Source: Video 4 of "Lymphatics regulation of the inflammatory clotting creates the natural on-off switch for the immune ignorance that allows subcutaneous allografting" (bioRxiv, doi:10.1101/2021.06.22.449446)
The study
The authors examine how lymphatic vessels of mouse ear skin handle the clotting of lymph. One of their treatments is photodynamic therapy (PDT): a light-activated drug, Visudyne (verteporfin liposomes), is injected into the skin, taken up by draining collecting lymphatics and irradiated with red laser light, to target the cells lining those vessels.

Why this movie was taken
It follows the tissue live after PDT. The dorsal dermis of a mouse ear was surgically exposed immediately after PDT. Green is FITC-labelled fibrinogen, injected intravenously; it reports fibrinogen, either dissolved or polymerised into fibrin. Collagen IV was also stained, to identify the draining lymphatics by shape, but is not shown. Single panel. Imaging began 2 h after PDT and 1.5 h after the fibrinogen injection, with one image per minute for about 2 h (printed clock 2:03:10 PM to 4:01:36 PM). Scale bar 75 µm. Mouse strain is not stated for this movie. The last frame has a black strip at the right edge, where there is no image.

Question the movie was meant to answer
Does the fibrinogen signal change in the exposed dermis and its lymphatic vessels during this period after PDT, and if so when and where?

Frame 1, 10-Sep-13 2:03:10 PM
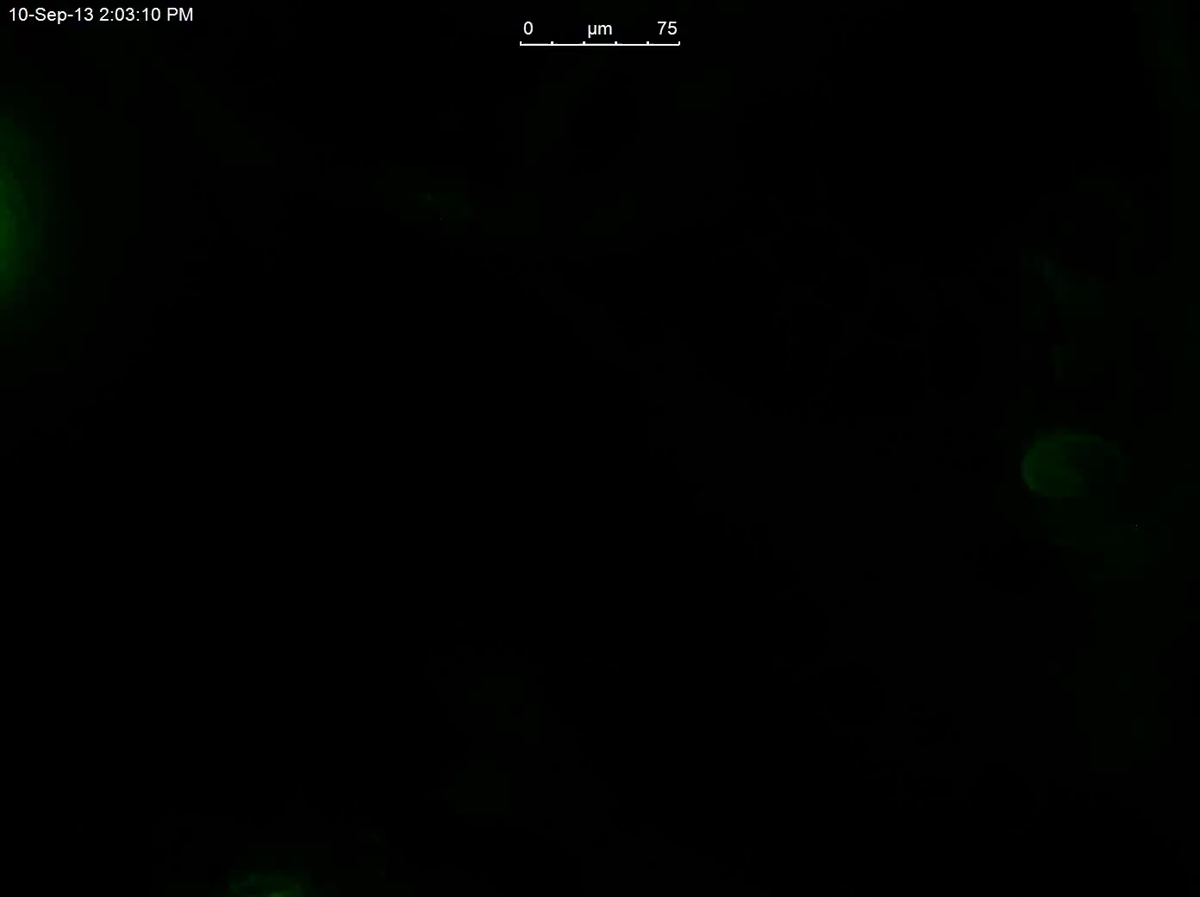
The tissue is mouse ear dermis, where blood vessels leak a little plasma protein, including fibrinogen, into the matrix. Initial lymphatics take up that fluid and pass it to collecting vessels, which propel it with contractile muscle and one-way valves. Lymph therefore carries fibrinogen and other clotting factors, yet normally stays fluid: clotting factors are dilute, and antithrombin, tissue factor pathway inhibitor and the lining itself restrain thrombin, which converts fibrinogen to fibrin (PMC8652051).

PDT challenges that lining. In earlier mouse ears, many cells of drug-draining collectors were necrotic by 1.5 h, yet drainage failed only at 6 to 9 h (PMC3978193). This movie, starting at 2 h, asks whether fibrinogen then enters, leaks from or polymerises in these vessels.

The dermis shows very little fibrinogen: most of the matrix is near black and no continuous vessel is filled or outlined. Even blood vessels, which should carry the injected tracer, do not show, so low levels may be hidden by the display. A few isolated bodies are bright, one about 50 µm long; they could be follicles, glands, label beside fat cells or local fibrin. Clustered dark, rounded profiles are probably fat cells excluding tracer. Without collagen IV the collectors cannot be located yet.

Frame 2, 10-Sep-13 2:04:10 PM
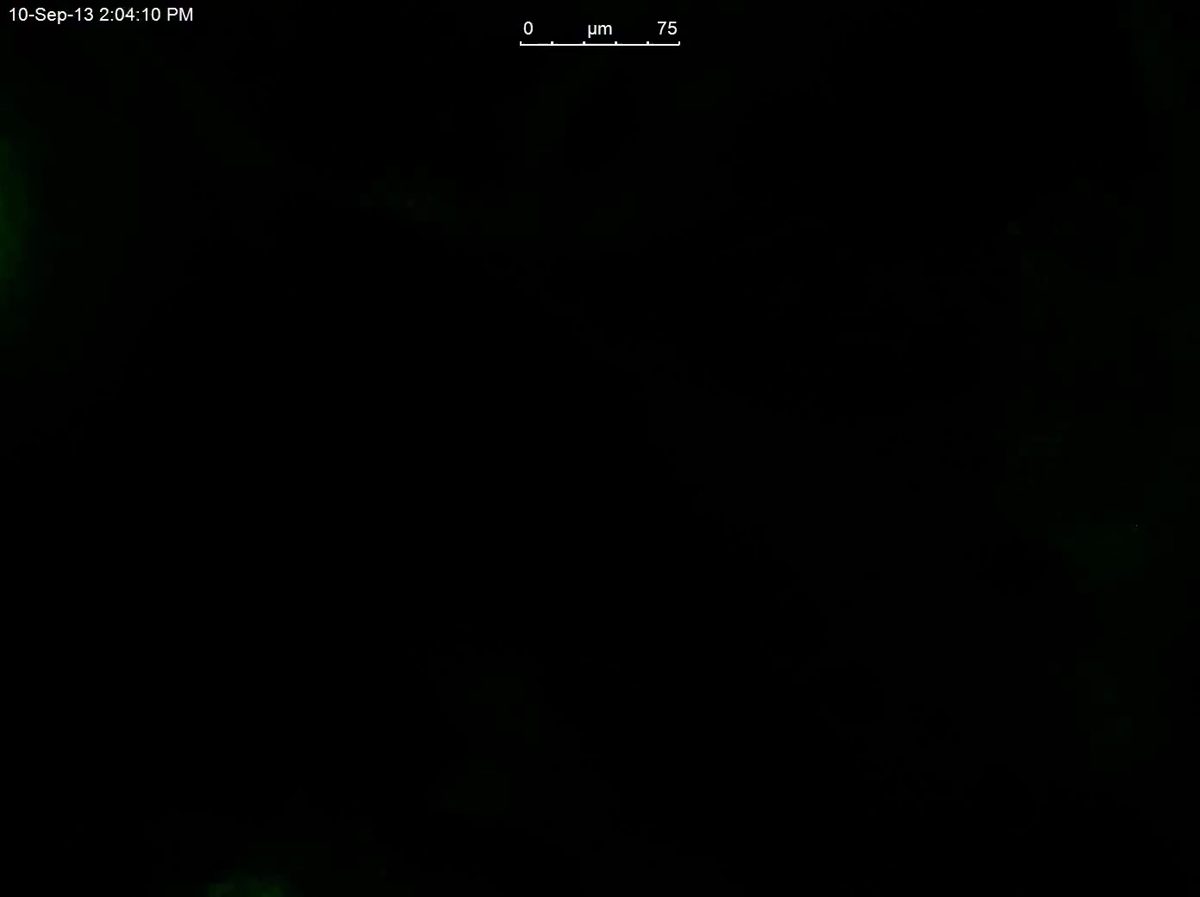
The dermis shows no detectable gain in fibrinogen over this minute: the matrix stays near black and no vessel lumen fills or becomes outlined. If PDT has already injured the collectors' lining, it has not yet produced clotting or leakage that this signal can reveal.

The one clear change is a loss. The rounded body about 50 µm across nearly disappears, but a trace of its outline remains in the same place, so it has probably lost brightness rather than drifted off. Plasmin normally takes many minutes or longer to dissolve a fibrin mass that size, so fibrinolysis is an unlikely cause. The bodies at the left and lower edges dim as well, and the lower one shifts by about 4 µm, which favours a small movement or refocus of the whole tissue. The body could still be a follicle, a gland or a fat cell with label around it; its brightness in the first frame is not a reliable baseline.

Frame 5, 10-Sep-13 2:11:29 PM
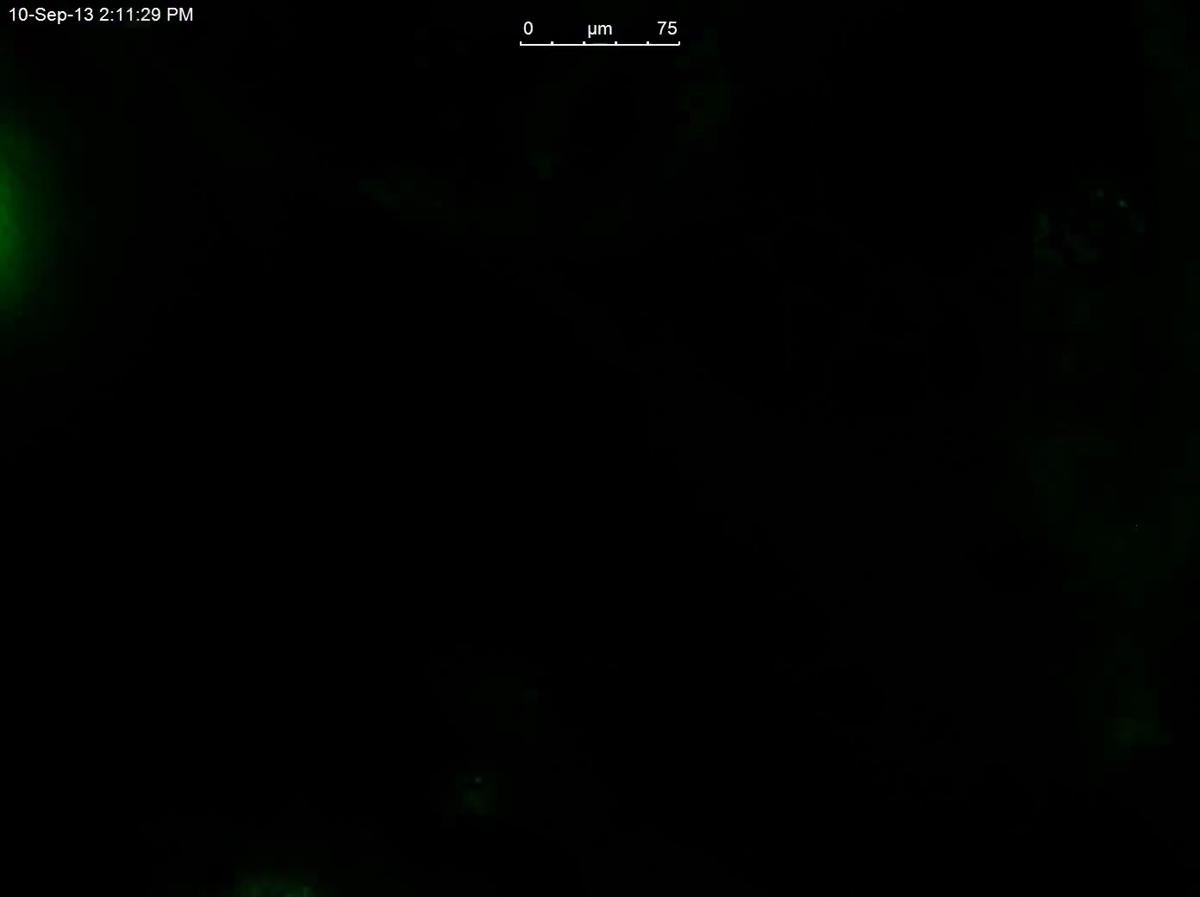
The dermis still shows no fibrinogen filling a lymphatic or spreading through the matrix. Most of it stays near black, so any PDT injury to the collectors' lining has not yet produced leakage or clotting that this signal can reveal.

The structure at the left edge is clearly brighter, but that alone does not show fibrinogen accumulating there. Other landmarks have shifted roughly 10 µm in the direction that would bring more of it into view, and the clock skips more than five minutes before this frame, leaving room for a shift or refocus.

Fine bright granules now stand out in a patch about 50 µm across near the right side, with another point in the lower dermis. The right-hand patch was already faintly present, so sharper focus probably explains part of the gain. The granules could be autofluorescent cell contents, tracer taken up by macrophages or small fibrin deposits. A real local deposit should persist and grow without further tissue movement.

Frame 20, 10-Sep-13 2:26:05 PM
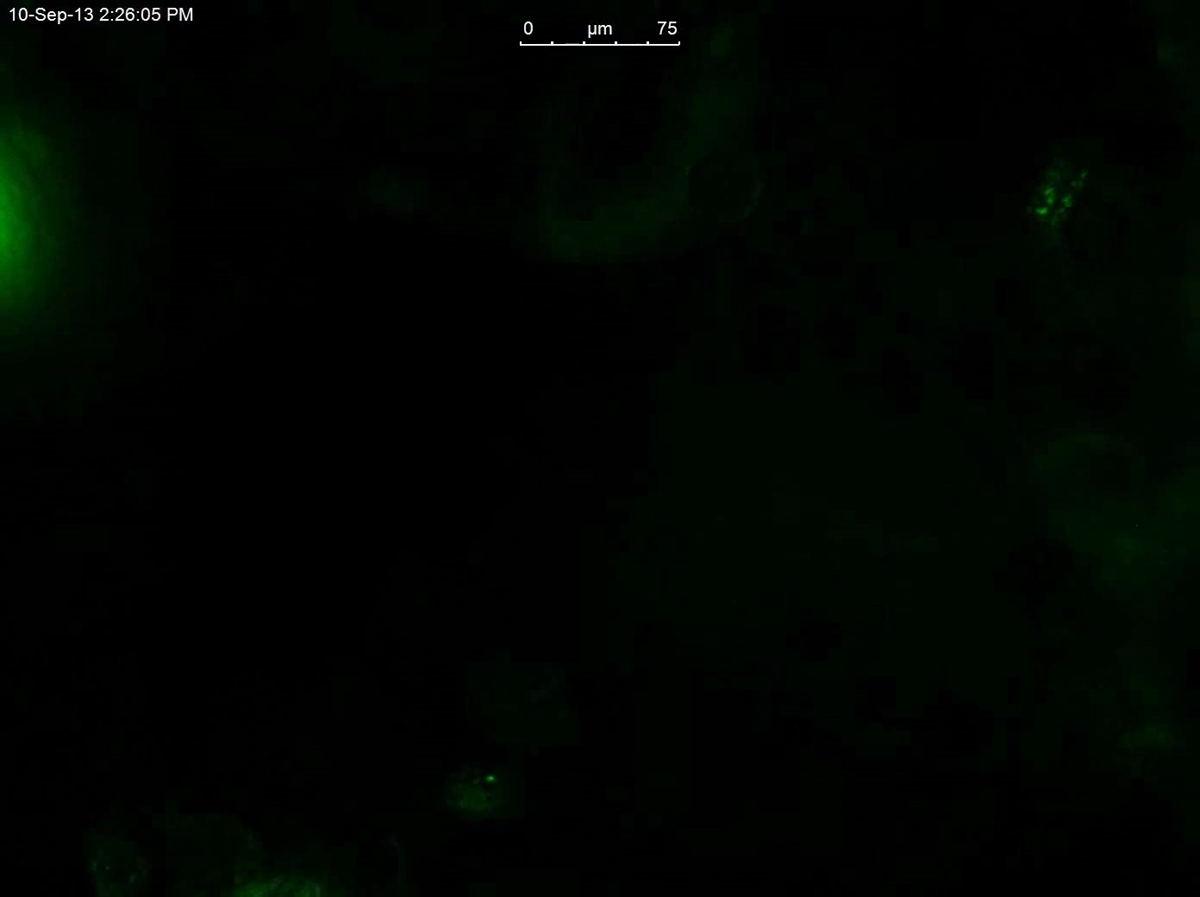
The dermis is starting to show fibrinogen between its cells, probably because plasma protein is leaking from blood vessels into the matrix. A very faint haze now covers much of the right half, leaving rounded gaps and a ring about 35 µm wide, which supports the earlier idea of fat cells excluding tracer. A curved band in the upper centre also strengthens progressively. It could be tissue fluid around a follicle or part of a vessel, but its shape alone does not identify a collector.

The left-edge structure and the first center-right signal jump between 2:15 and 2:19, across a gap in imaging, so movement or refocusing may have contributed there. Most of the matrix gain comes afterwards, building from frame to frame between 2:20 and 2:26 while the left edge largely levels off. That steady rise suits leakage better than a single change of focus. The right-hand granules persist but now cluster beside a dark rounded profile; this rearrangement leaves cell contents, uptake and fibrin all possible. I see no fibrin strands or clot-filled lumen. Surgery as well as PDT could cause leakage: damaged vessels in ears exposed this way leak dextran into the tissue (PMC3581585).

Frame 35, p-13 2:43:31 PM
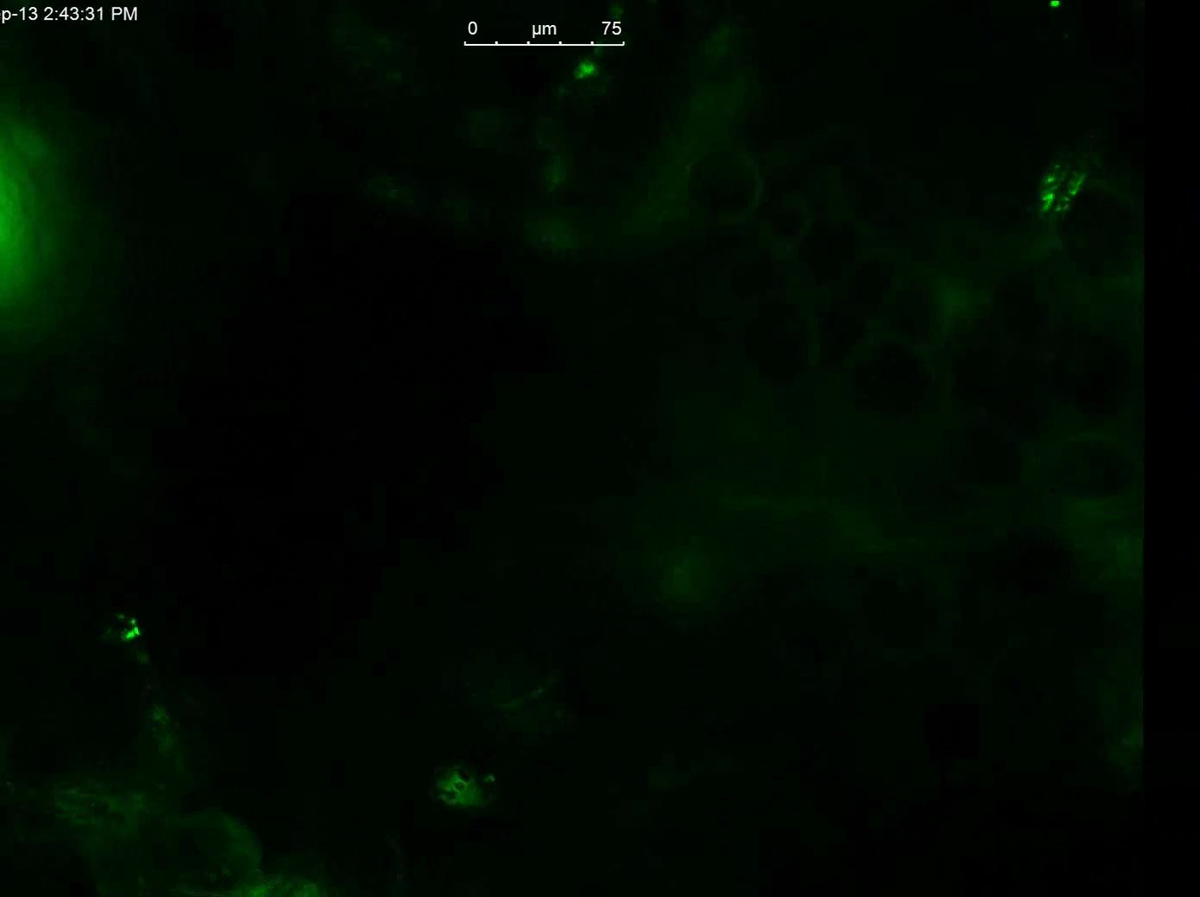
The dermis keeps gaining fibrinogen between its cells, most simply by continued leakage of plasma protein into the matrix. Rounded profiles on the right are now outlined by a mesh of thin rims, strengthening the case for fat cells with tracer in the narrow spaces around them. A diffuse patch and faint streaks below them also build from about 2:34, while the center-left stays darkest.

At the lower left, a compact bright body advances about 60 µm between 2:34 and 2:37 and then stays put, while its surroundings keep their place. It travels along one line, and a labelled strand appears behind it by 2:37. Its fastest step, about 30 µm in under a minute, well exceeds the roughly 8 µm/min reported for neutrophils in infected mouse skin (PMC2645696). Label advancing in a narrow channel could explain it; so could a sloping strand cut at changing depth, since nearby granules vanish during the same step.

Granules also appear near the top, and a body in the lower dermis brightens around dark, vacuole-like gaps, like cells holding label. The curved band dims at about 2:28 and recovers by 2:43, partly a focus effect. No collector is recognizably filled or clotted.

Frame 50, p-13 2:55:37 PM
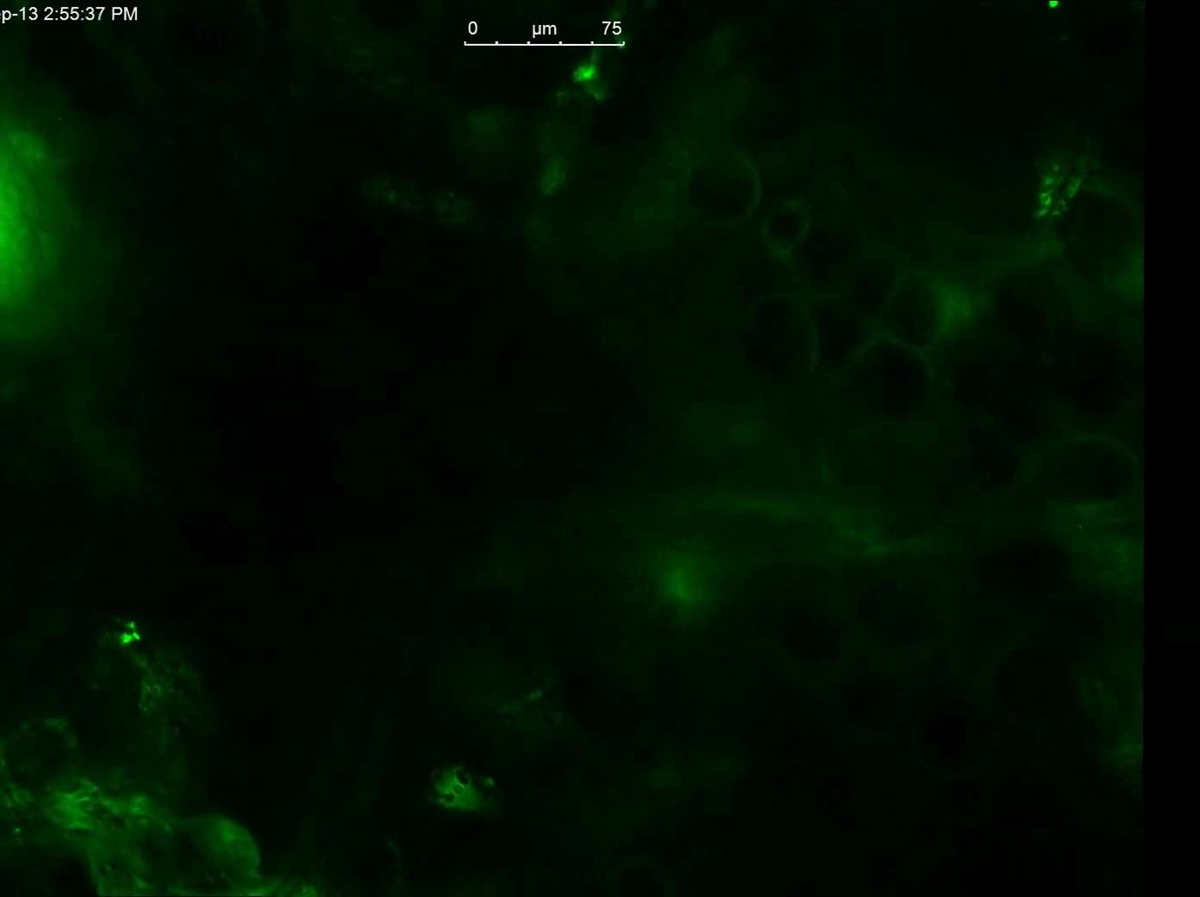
The dermis at the lower left is gathering fibrinogen into a fibrous texture, the first pattern here that could be fibrin rather than dissolved tracer. Around 2:45 to 2:47 its signal rises and granules flare near the edge, then disperse. By 2:50 the faint strand below the settled granular body has widened into a fine net about 30 µm across, which persists while the tissue beneath stays brighter and more fibrous. Leaked fibrinogen meeting tissue factor, exposed by surgery or PDT injury, could polymerise this way; tracer coating collagen bundles, or a small focal shift, could look similar.

Elsewhere the rise is general and substantial: fat-cell rims and center-right streaks gain well over half, and the patch beside the streaks roughly doubles into a compact body. The upper curved band keeps gaining but blurs, so tissue depth is probably still changing.

From about 2:48 a faint pair of parallel lines, some 20 µm apart with a dimmer gap, appears in the lower dermis and leads up toward the streaks. It could be the walls of a small vessel, coated rather than filled, or a nerve or fibre bundle. Without collagen IV it cannot be called a collector.

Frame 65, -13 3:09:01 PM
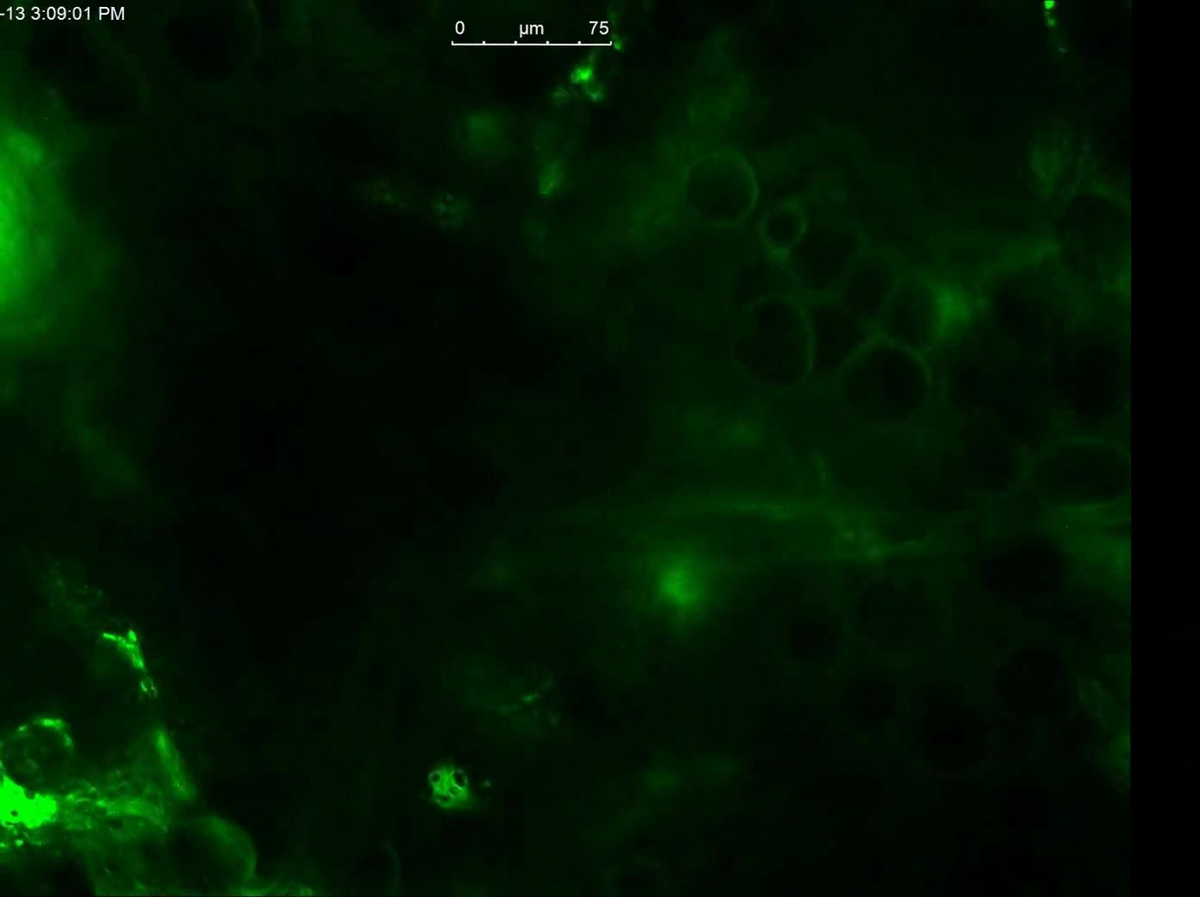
The dermis is still taking up fibrinogen throughout: fat-cell rims and center-right streaks gain about 40% over these 13 minutes, as continued leakage outpacing clearance would give. The compact body beside the streaks rises faster, by about 60%, so label may be collecting there.

The lower left gains most. Bright granules appear by 2:59 at the left edge and fuse by about 3:05 into a dense, pitted mass about 30 µm across. Leaked fibrinogen polymerising locally would do this; so would labelled leukocytes gathering.

Between 3:03 and 3:07 the settled granular body lengthens into a forked strand, and a second segment brightens in line below it, together spanning about 85 µm. They could be fibrin along a fibre or small vessel, or an elongating cell. The fine net beneath is gone by 3:05, so it was not stable fibrin held in view. The field was repositioned across the 3:03 to 3:06 interval, and the upper-right granules blur at the same time, so a change of depth may have brought strand and mass into view.

The pair of faint lines in the lower dermis stays in place, its gap still dimmer than its edges. No lumen is recognizably filled.

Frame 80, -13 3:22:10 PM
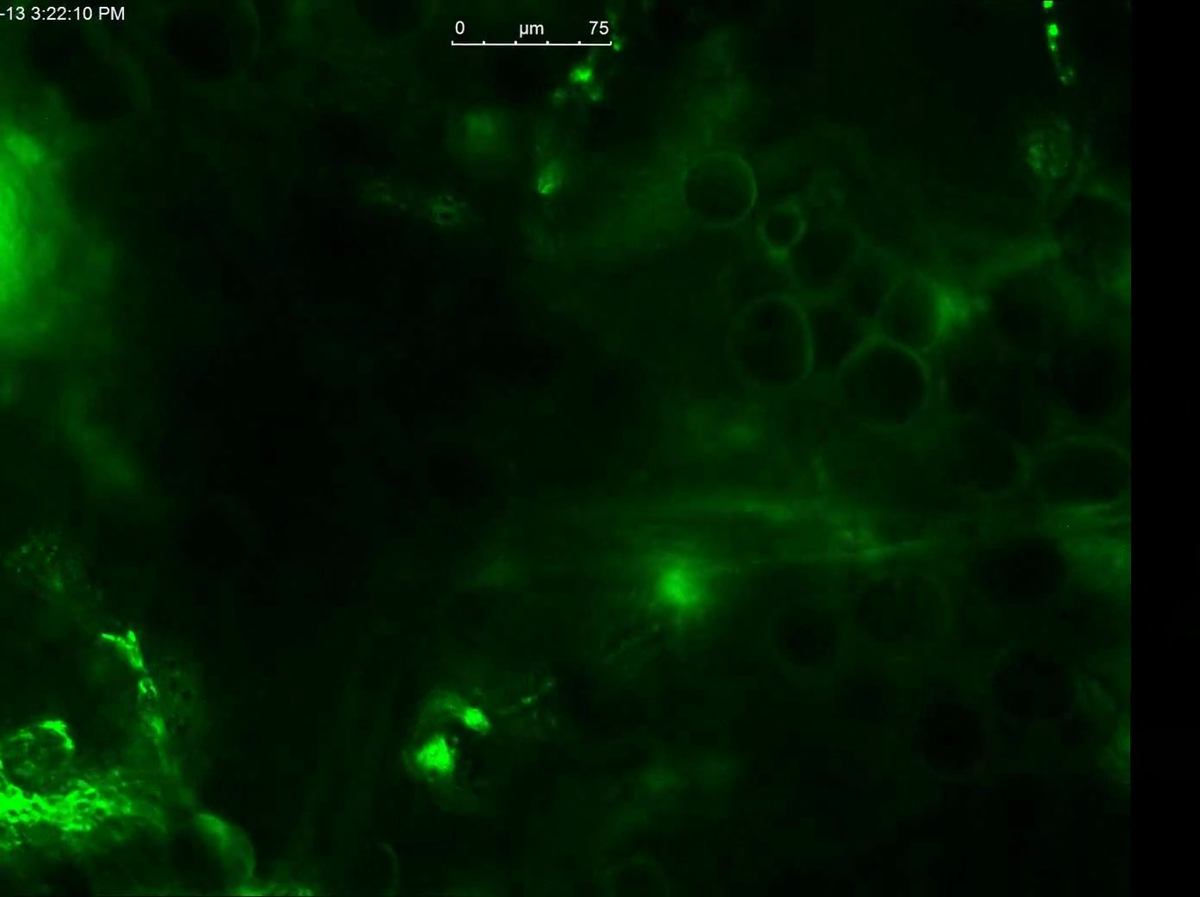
The dermis goes on accumulating fibrinogen until about 3:20, when the rise stops. Over this interval fat-cell rims gain about 20%, center-right streaks nearly 30%, and the compact body beside them 40%, so leakage still exceeds clearance for most of it.

The most changeable bright bodies look more like labelled cells than clot. The vacuolated body in the lower dermis holds its form until about 3:13, becomes compact by 3:15, then by 3:17 gives way to two foci joined by an arc around a dark space, which brighten through 3:22. Its neighbours stay put, so this probably reflects a leukocyte changing shape or a second one arriving. Its round gaps, about 4 to 5 µm, could be vacuoles; red cells trapped in a small clot would also leave such gaps, and local depth change remains possible.

At the lower left, the dense mass loosens into a coarse, pitted mesh spreading away from the edge. Granule-filled cells would rearrange this readily, although fibrin between them is not excluded. The forked strand stays anchored, so fibrin on a fibre remains plausible there, while its lower segment fades. Bright beads at the upper right line up over about 35 µm, along a possible fibre, small vessel or cell process.

